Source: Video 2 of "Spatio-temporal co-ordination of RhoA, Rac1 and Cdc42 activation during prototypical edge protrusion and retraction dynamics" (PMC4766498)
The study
The authors seed REF52 rat embryonic fibroblasts in fibronectin-coated microfluidic chips, in low-serum medium, and apply then wash out pulses of the growth factor PDGF or the Rho kinase inhibitor Y-27632. They follow the cell edge, F-actin, adhesions and Rho GTPase biosensors.

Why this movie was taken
It is part of the basic description of the Y-27632 pulse. One cell expresses Lifeact-mCherry (labels F-actin), imaged by epifluorescence. Upper left: cell outline coloured by edge velocity (no colour key in the frames shown). Upper right: F-actin, coloured by fluorescence intensity, with white lines marking the magnified region. Bottom: that region in inverted black and white, so darker means more signal. A red bar marks the pulse. The protocol is about 30 min before, 30 min with drug and 30 min after washout, one image every 2 min; clock in hours:minutes (00:00 to 01:28). Scale bars 10 µm.

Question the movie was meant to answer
How do the cell edge and F-actin behave before, during and after the Y-27632 pulse?

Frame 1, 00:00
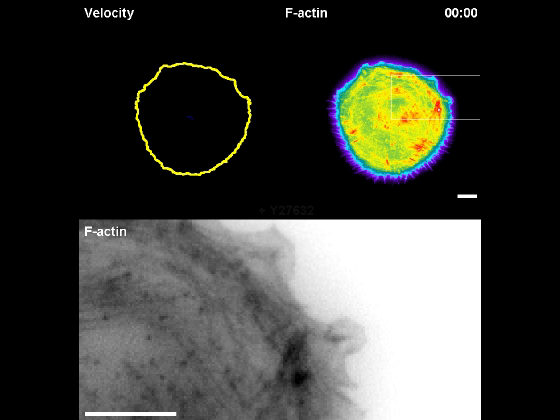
This REF52 fibroblast is a cell whose edge is set by two opposing actin systems. At the margin, Rac- and Cdc42-driven polymerisation pushes the membrane out as lamellipodia and filopodia. Behind it, RhoA acts through Rho kinase (ROCK), which raises myosin light chain phosphorylation and, through LIM kinase and cofilin, stabilises filaments. The resulting actomyosin bundles pull on integrin adhesions to fibronectin and hold the edge in. Y-27632 blocks ROCK, so the pulse asks what the edge does when that contractile brake is lifted, and whether the effect reverses on washout.

The drug is not yet present, and the cell is spread as an unpolarised disc about 60 µm across, with no dominant front. Lifeact shows bundles curving parallel to the margin, probably contractile arcs, and a dense actin patch where they converge near the edge. Between two small, thin protrusions the edge bows inward along these bundles, as expected if they are under tension, though myosin is not labelled. Fine spikes fringe much of the periphery; they could be filopodia or retraction fibres, which one frame cannot separate. In epifluorescence, the brighter interior partly reflects cell thickness. The uniform velocity outline says little, since there is no earlier frame to measure motion against.

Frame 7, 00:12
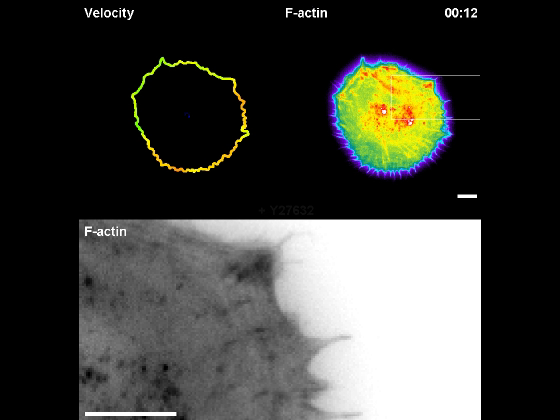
Even before the drug, this edge is dynamic. The cell first pulls in around most of its margin, losing about 6% of its spread area by 00:04, and then the balance splits: contraction keeps winning on one flank while the opposite side creeps outward. The two thin protrusions near the actin patch fold back within about 4 to 6 minutes. The membrane then draws into smooth inward arcs between pointed tips, as expected when cortical tension pulls on a margin pinned at a few adhesions (not labelled here). The spikes left at those tips as the edge withdraws are best read as retraction fibres, which settles the earlier question for this region only. The far edge has advanced by roughly 2–3 µm, so the cell recovers nearly all its area and ends up shifted slightly rather than simply shrunken.

F-actin reorganises too. The curved bundles and dense patch break up over about 8 minutes, while actin gathers at the corner where one protrusion collapsed, probably bundles anchoring at a loaded adhesion. Actin puncta also cluster near the cell centre; their identity is unclear, and thickness may add to their brightness. This turnover is the baseline for judging ROCK inhibition.

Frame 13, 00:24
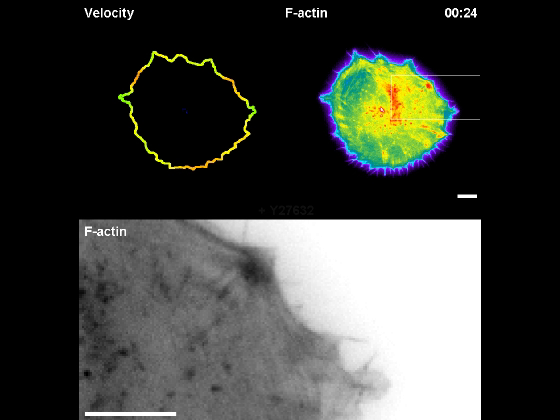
Still without drug, the flank that was retracting has switched to protrusion, so contraction and polymerisation alternate at the same stretch of edge within minutes. The spikes left there stay almost fixed until about 00:18, supporting their identity as anchored retraction fibres. Thin membrane then fills the bay between them, advancing about 3 µm, and by 00:24 it forms a small, spiky lamellipodium. Rac-driven branched actin assembly probably powers this, with the attached fibres as footholds.

The cell also becomes more angular: pointed protrusions emerge at the opposite side and along the adjacent margin, with shallow concave edges between them. The actin streaks at the corner condense into one focus by about 00:16, and that corner stays put. An actin bundle now lines the concave margin leading into it, as expected for a tensioned arc tied to an adhesion, although neither force nor adhesion is labelled. Contraction therefore still appears to confine protrusion to discrete sites, giving ROCK inhibition a clear pattern to disrupt.

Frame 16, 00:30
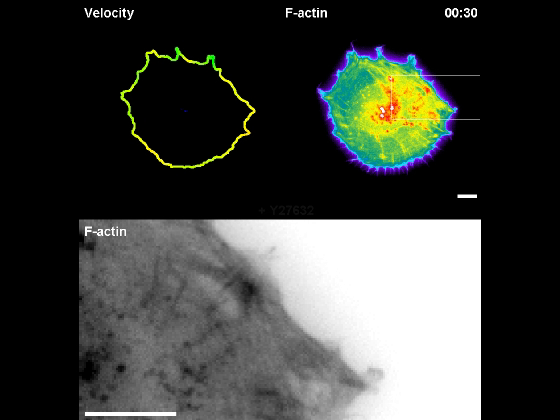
Contraction has regained the upper hand on this flank, ending the brief protrusion just before the nominal drug start; no pulse bar is shown yet, so this is still baseline. The small lamellipodium folds back within about 4 minutes, leaving a pointed tip with a thick actin bundle running into it.

The corner that had stayed put now gives way: its dense actin focus slides inward by about 2 µm, while a thin remnant marks the old tip. The anchorage has probably slipped or partly released under load, with myosin pulling along the bundles that converge on the focus. The margin between the two sites pulls back slightly and straightens. Fine interior bundles form and fragment within minutes.

On the adjacent margin, narrow tips lengthen by about 2–3 µm, mostly after 00:28, while the concave edges between them barely advance. ROCK-dependent tension probably keeps protrusion narrow here, but only the drug can test that.

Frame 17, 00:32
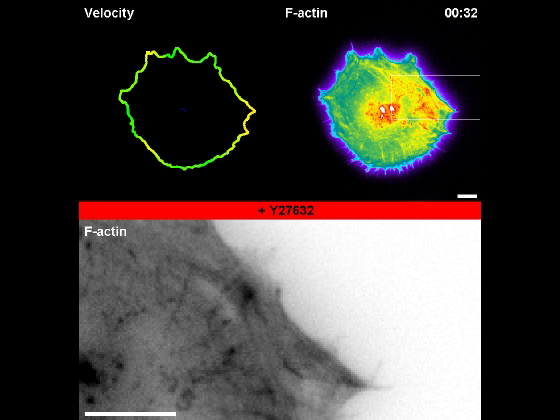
The drug bar has just appeared, so ROCK is probably only starting to lose activity, and the contractile architecture is still largely in place. In the magnified region the dense actin focus barely moves, its bundles still converge on it, and the margin running to the pointed tip stays concave. Existing myosin phosphorylation and crosslinked bundles need time to decay after ROCK is blocked, so a short lag is expected. The tip's curled remnant gives way to thin, straight fibres, consistent with tethers still attached to the substrate.

Elsewhere the edge may be starting to give: the margin between and beside the narrow tips moves out by up to about 2 µm, parts of the far side by about 1 µm or less, and the tips look broader-based. That could be early loss of the brake, but the whole-cell gain is small and within baseline fluctuation. Some interior actin puncta fade, as they did before the drug. The haze around the cell brightens abruptly together with the bar and extends into the empty field, so it probably comes from the pulse medium and should not be read as new lamella.

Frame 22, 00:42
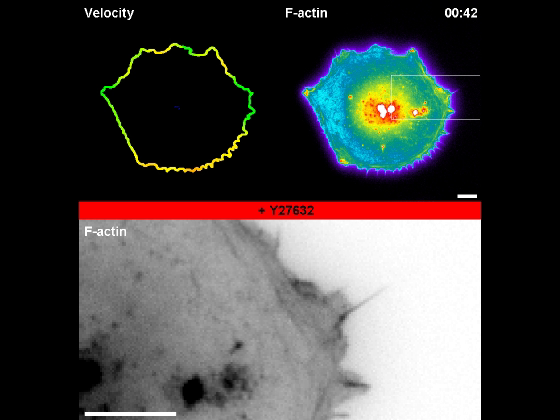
ROCK inhibition now releases the edge and dismantles the interior contractile network. The release is fast: between 00:32 and 00:34 about three quarters of the margin moves outward, by roughly 1.3 µm on average, the quickest whole-cell spreading so far, while the magnified bundles are still intact. Spread area rises by about a quarter by 00:42. Between 00:34 and 00:38 the dense actin focus and its converging bundles disperse, leaving mainly thin arcs parallel to the margin, which fade further by 00:42. In cultured human fibroblasts, central stress fibres need ROCK while peripheral ones depend more on MLCK (reviewed in PMC5694213); that may explain this order.

The brake does not lift uniformly. The body of the pointed corner first draws back about 3 µm, leaving a spike, perhaps through residual pull along the arcs. Spiky protrusions then fill the formerly concave margin beside it, with actin at their tips. The opposite corner extends about 9 µm, mostly after 00:38. The flank below it advances about 5–6 µm but keeps a straight outline, so some tension probably persists along it. The narrow tips on the adjacent margin broaden, supporting the earlier hint.

Lifeact falls across the lamella, as expected from bundle loss, though thinning may contribute. Coarse interior actin clumps grow; their identity is unclear.

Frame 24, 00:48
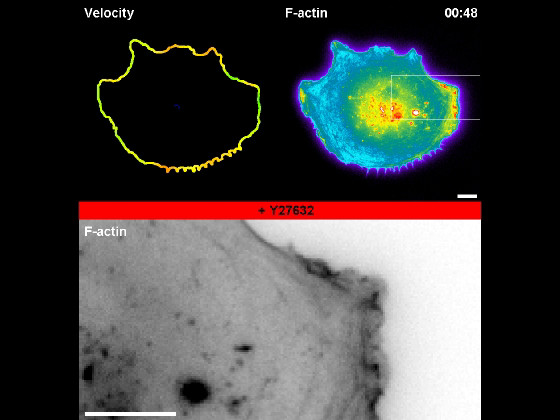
With ROCK blocked, protrusion is no longer confined to narrow tips and joins into broad fronts. By 00:44 the spike in the magnified region has become a pointed protrusion with parallel bundles, as if membrane advanced along it, but a notch still separates it from the protrusion below. By 00:48 that notch has filled by almost 4 µm, leaving a nearly straight front lined with patchy, dense F-actin. Rac-driven branched assembly and ruffling probably produce it; in other cells ROCK restrains Rac through FilGAP.

The opposite corner broadens likewise, and the once-straight flank below it bows out 2–3 µm as its lower anchor point rounds off and retreats slightly, suggesting that its residual tension has relaxed. Smooth concave shoulders remain between the new fronts and the lengthening tips on the adjacent margin, so contractility or membrane tension probably persists there.

Interior actin clumps shrink or scatter, although one large clump in the magnified region remains. Whether these clumps respond to the drug is still open.

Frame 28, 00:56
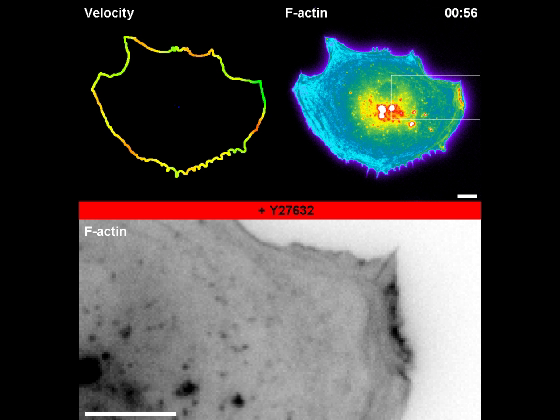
With ROCK still blocked, the broad front in the magnified region keeps gaining ground, about 2–3 µm over the interval, but in protrusion-and-ruffle cycles. Dense F-actin patches move along the edge between successive images. By 00:52 thin lamellipodium spreads past an actin band parallel to the margin; by 00:54 the edge has paused or slipped back, with a dense ridge on its rim, before advancing again by 00:56. Rac-driven branched assembly followed by upfolding of weakly attached membrane would explain this. The band may be lamellipodial actin compacted into an arc, without needing full ROCK activity.

Broadening is not permanent. The opposite corner advances about 3 µm but sharpens to a point, the upper tip lengthens, and the margin between the upper tips falls back into a shallow arc. Whole-cell spreading has slowed sharply: outward and inward stretches of margin now nearly cancel. Distinct bundles along the far flank, still bowed outward, support ROCK-independent maintenance of peripheral actin, possibly through MLCK.

Central actin clumps enlarge again while an outer one shrinks. They fluctuate, but remain larger overall than before the drug.

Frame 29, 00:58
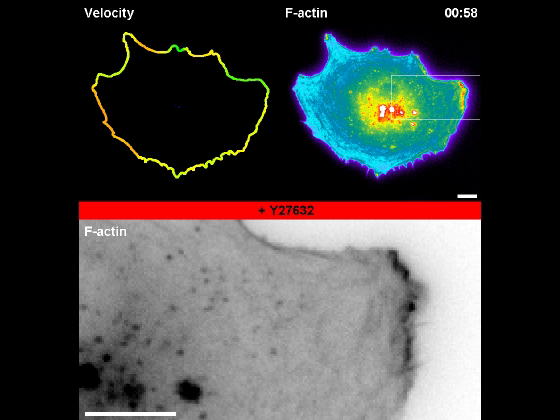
With ROCK still blocked, the front in the magnified region advances unevenly, as separate stretches of edge go through their own protrusion-and-ruffle cycles. Just below the pointed corner, thin lamellipodium pushes out about 3 µm in two minutes, past a dense actin ridge, while the stretch below barely moves and mostly rearranges its actin. The corner spike and its short bundles disappear, leaving a blunt shoulder. Rac-driven branched assembly probably drives the advance, with the ridge as upfolded or compacted membrane behind it. The arc behind the front fades, so it was transient actin rather than a stable contractile bundle.

Elsewhere, lamella fills the concavity further down this side. The upper tip extends about 2 µm with actin at its end. The bowed far flank becomes slightly jagged and locally draws in by about 1 µm, so some retraction survives near the end of the pulse, perhaps through ROCK-independent myosin activity or local loss of adhesion.

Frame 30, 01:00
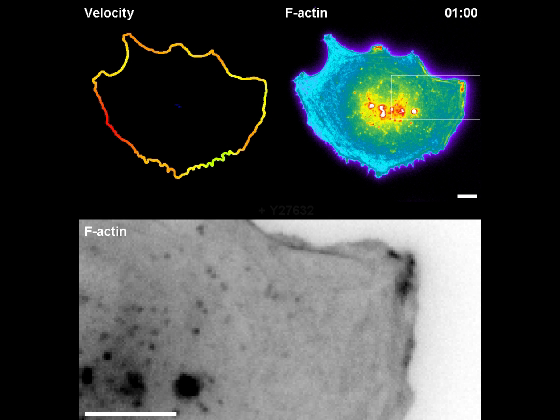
The cell has reached its widest spread, about 45% more area than when the drug arrived, and advance and retreat around its margin still nearly balance. The drug bar has just gone, but the glow that came with the pulse medium still surrounds the cell, so ROCK is probably still blocked. The far flank, already slipping at 00:58, draws in another 1–2 µm and its jagged margin smooths out, as if weakly held points let go and tension pulled the edge taut. Retraction remains concentrated there rather than spreading around the cell, and because it began under drug I would not credit it to washout.

In the magnified region, the thin lamellipodium that had just advanced folds back about 1 µm. The continuous actin ridge breaks up, leaving its densest F-actin at a squared corner, consistent with another ruffling cycle. Around that corner, thin membrane instead pushes out by up to about 1 µm, leaving the former edge's actin bundle behind it. The middle bump on the upper margin broadens and gains dense actin, probably a ruffle. Branched assembly therefore still seems active, and the drug-induced broad shape persists.

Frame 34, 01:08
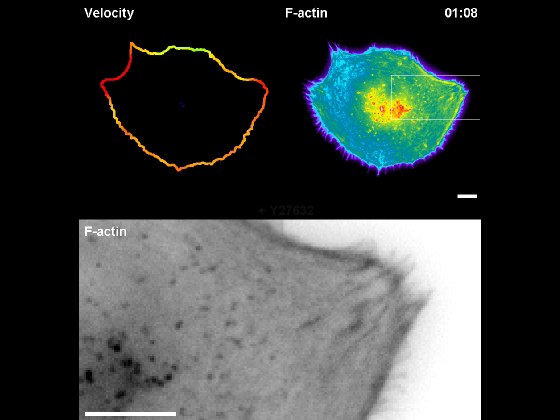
The contractile brake returns within about 8 minutes of washout: bundles reassemble and retraction spreads around most of the cell. The glow of the pulse medium is gone by 01:02, and by 01:04 about two thirds of the margin is moving inward. ROCK is probably phosphorylating myosin light chain again and, through LIM kinase, sparing filaments from cofilin.

Recovery is staged. By 01:02 the dense ruffles at the squared corner are gone, but by 01:04 thin lamellipodium still advances there by about 1–2 µm while faint bundles appear behind it. From 01:06 the corner sharpens and bundles thicken, converging on it, probably at loaded adhesions. The margin below pulls in by about 3 µm and straightens along a thick actin cable. The opposite flank and both left-hand tips withdraw about 4–5 µm, leaving spikes best read as retraction fibres. This broad, bundle-associated response favours washout as the driver, unlike the local slipping at 01:00.

Protrusion persists on the upper margin, where the notches between its bumps fill by about 3 µm. The large central actin clumps, present through most of the pulse, begin breaking into smaller puncta by 01:02, just as the drug medium clears. That timing suggests a link to ROCK, but similar clumps formed before the drug, so it is not proof.

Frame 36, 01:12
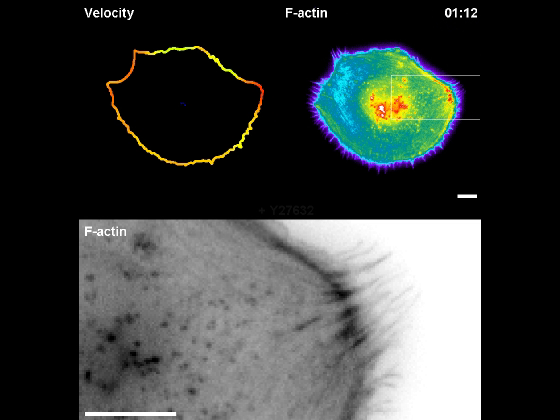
Contraction now dominates, and washout drives the cell into a smaller, rounder shape as its corners are hauled in. In the magnified region, the sharp corner collapses over both two-minute steps: the actin-rich edge withdraws about 6 µm, leaving a fan of thin strands several micrometres long, almost certainly retraction fibres still tethered to fibronectin. The bundles behind it shorten and condense, first as converging streaks at 01:10, then as a row of dense foci along the blunted edge by 01:12. Those foci probably mark bundle ends on adhesions that are slipping or reforming under restored myosin pull. One short interior actin streak barely moves while the edge approaches it, so it may be anchored to the substrate.

The left-hand tips draw in a further 3–4 µm, and the lower point retracts into a smooth curve. The upper margin flattens as its remaining notch disappears; only small lips of thin membrane extend beyond the cable along its right-hand part, so protrusion there has weakened.

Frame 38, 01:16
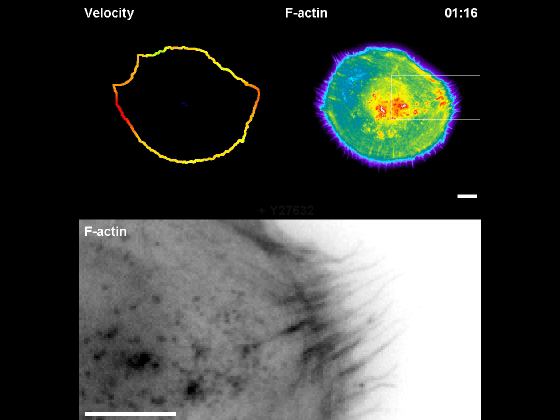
Contraction keeps rounding the cell after washout, and the fastest withdrawal has moved to the opposite flank. That side withdraws about 4 µm, mostly after 01:14, leaving its angular point blunt but still recognisable. In the magnified region, the actin-rich edge retreats another 3–4 µm, slower than before, and leaves more retraction fibres. Its dense foci break up into parallel streaks, probably bundle ends remodelling as some adhesions slip.

The interior streak shifts inward by only about 1 µm while the edge catches up with it. From 01:14 a thin fibre extends from it toward the cell centre, reaching a punctum by 01:16. This supports an anchored site where a stress fibre is assembling under restored ROCK activity, although no adhesion is labelled.

Contraction is still not complete: beside the actin cable, a thin web of membrane fills in by 01:14, then collapses into a concave arc as the cable loosens into diffuse strands. Lifeact rises across much of the lamella, consistent with bundle recovery, but a contracting cell also thickens.

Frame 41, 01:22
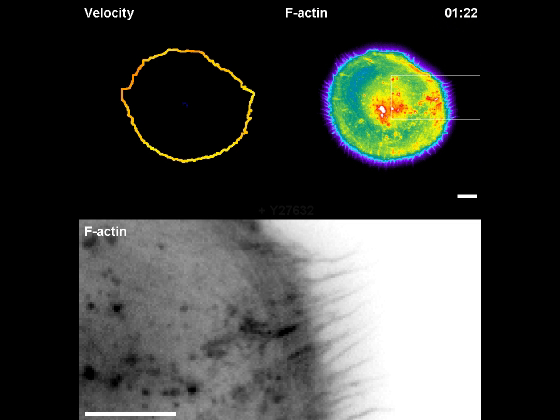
Contraction keeps shrinking the cell as its shape approaches a near-disc, and the pull is now spread almost evenly around the margin. The left flank draws in by about 4 µm, mostly by 01:20, and the edge in the magnified region by about 3 µm. Whole-cell retraction dips at 01:18 but is back near 0.3 µm per minute by 01:22, so the velocity outline, uneven until 01:18 and then more uniform, reports steady inward movement rather than a stop. With the last corner gone, tension probably acts on a similar number of adhesions everywhere, but it has not come into balance with them.

F-actin at the magnified margin changes from many parallel streaks into a smoother, dense rim with two prominent streaks. Fine arcs parallel to the edge appear by 01:20, consistent with actomyosin being rebuilt, though cell thickening could add to the rim signal. Retraction fibres persist, so the substrate still tethers the withdrawn edge.

The interior streak moves less than 1 µm, supporting anchorage. Its inward fibre is gone by 01:18, however, so it was transient rather than a lasting stress fibre. Puncta pass through ring-like arrangements, then an irregular actin clump abuts the streak by 01:22. Their identity is unclear.

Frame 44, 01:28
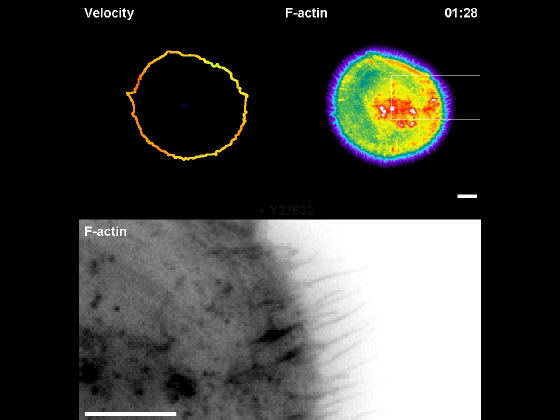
Contraction continues at about the same pace, roughly 0.3 µm per minute averaged around the margin, but is uneven again. The left flank draws in about 3 µm over 6 minutes, while the upper-right margin barely moves along its straightened, prominent actin bundle. That margin may be held by the bundle and its end anchors, so the cell is still shrinking when the movie ends.

In the magnified region, the edge retreats up to about 2 µm in its upper part and less beside the streaks. The main streak's outer end hardly shifts, but by 01:24 it has lengthened inward, from about 3 to 4–5 µm, and it is thick by 01:28; its neighbour thickens too. That pattern fits actomyosin bundles growing from adhesions that strengthen as ROCK-dependent tension returns, though neither adhesions nor myosin are labelled. The clump beside the streak breaks into puncta by 01:26 and mostly disperses, so it was not a lasting fibre. Central clumps enlarge again, now without drug, so ROCK inhibition is not required for them.

After washout, the cell ends near its starting size but rounder, fringed by retraction fibres and without the drug-induced broad fronts: contractile control recovered, not the original edge pattern.

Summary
A fibroblast edge balances actin polymerisation, which pushes membrane outward, against ROCK-dependent actomyosin, which pulls on adhesions. Before drug (00:00–00:30), this cell alternated local protrusion and retraction, changing from a disc about 60 µm wide into a polygon with narrow tips and concave, bundle-lined edges. After the bar appeared at 00:32, about three quarters of the margin moved out by 00:34, and bundles in the magnified region dispersed by 00:38–00:42. Spiky protrusions joined into a broad front by 00:48, which advanced through ruffling cycles, probably Rac-driven. The cell reached about 90 µm across by 00:56 and its largest area, about 45% above drug onset, at 01:00. Slipping of one flank was already present at 00:58. The pulse medium cleared by 01:02; bundles reassembled and retraction spread widely by 01:04–01:08. The magnified corner collapsed onto dense actin foci by 01:12, leaving retraction fibres; the opposite flank followed. Contraction then continued at a nearly steady pace, about 0.3 µm per minute, to 01:28, leaving a near-disc of roughly starting size with thickened actin streaks.

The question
The movie answers this clearly for one cell, but only partly in general. Before drug, protrusion is local and short-lived, with curved or converging bundles (00:00, 00:32). During the pulse, protrusion broadens and the cell spreads; interior bundles fade, while actin concentrates in edge ruffles and some peripheral bundles persist (00:56). After washout, the edge retracts, bundles and foci return and retraction fibres remain (01:12, 01:28). Contraction recovers, but the angular shape present at drug onset does not. The baseline was itself drifting, there is no mock pulse, velocity has no key, and myosin, adhesions and Rho GTPase activity are not shown, so the mechanism is inferred. Other cells in the study's companion movies fit it: during the pulse the Rac1 sensor rises near the edge and bright VASP adhesions disappear, and both changes begin to reverse after washout.

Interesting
Washout may cause rebound contraction. Cell area is about 2,950 µm² at 00:32 but about 2,600 µm² and still falling at 01:28. In a companion cell the RhoA sensor drops at drug onset, climbs above baseline while ROCK is blocked, and declines over about 10 minutes of washout; restored ROCK may therefore meet excess active RhoA at first. Baseline drift could also explain the shrinkage. Confidence is low to moderate; test with RhoA biosensors, traction force and mock pulses in many cells.

Some edge actin resists ROCK inhibition. Bundles line the far flank and concave shoulders persist at 00:56, possibly through MLCK, which has been reported to support peripheral stress fibres in fibroblasts (PMC5694213), residual ROCK activity or membrane tension. I am confident in the pattern, not the cause. Test with labelled myosin, higher drug doses and added MLCK or myosin II inhibition.

An interior streak may seed recovery. It stays nearly fixed as the edge reaches it (01:10–01:16), then lengthens inward from about 3 to 4–5 µm and thickens by 01:28. It could be an adhesion surviving retraction and growing a stress fibre. Confidence is moderate for anchorage, lower for its role. Test with paxillin and myosin imaging, then laser-cut the streak.

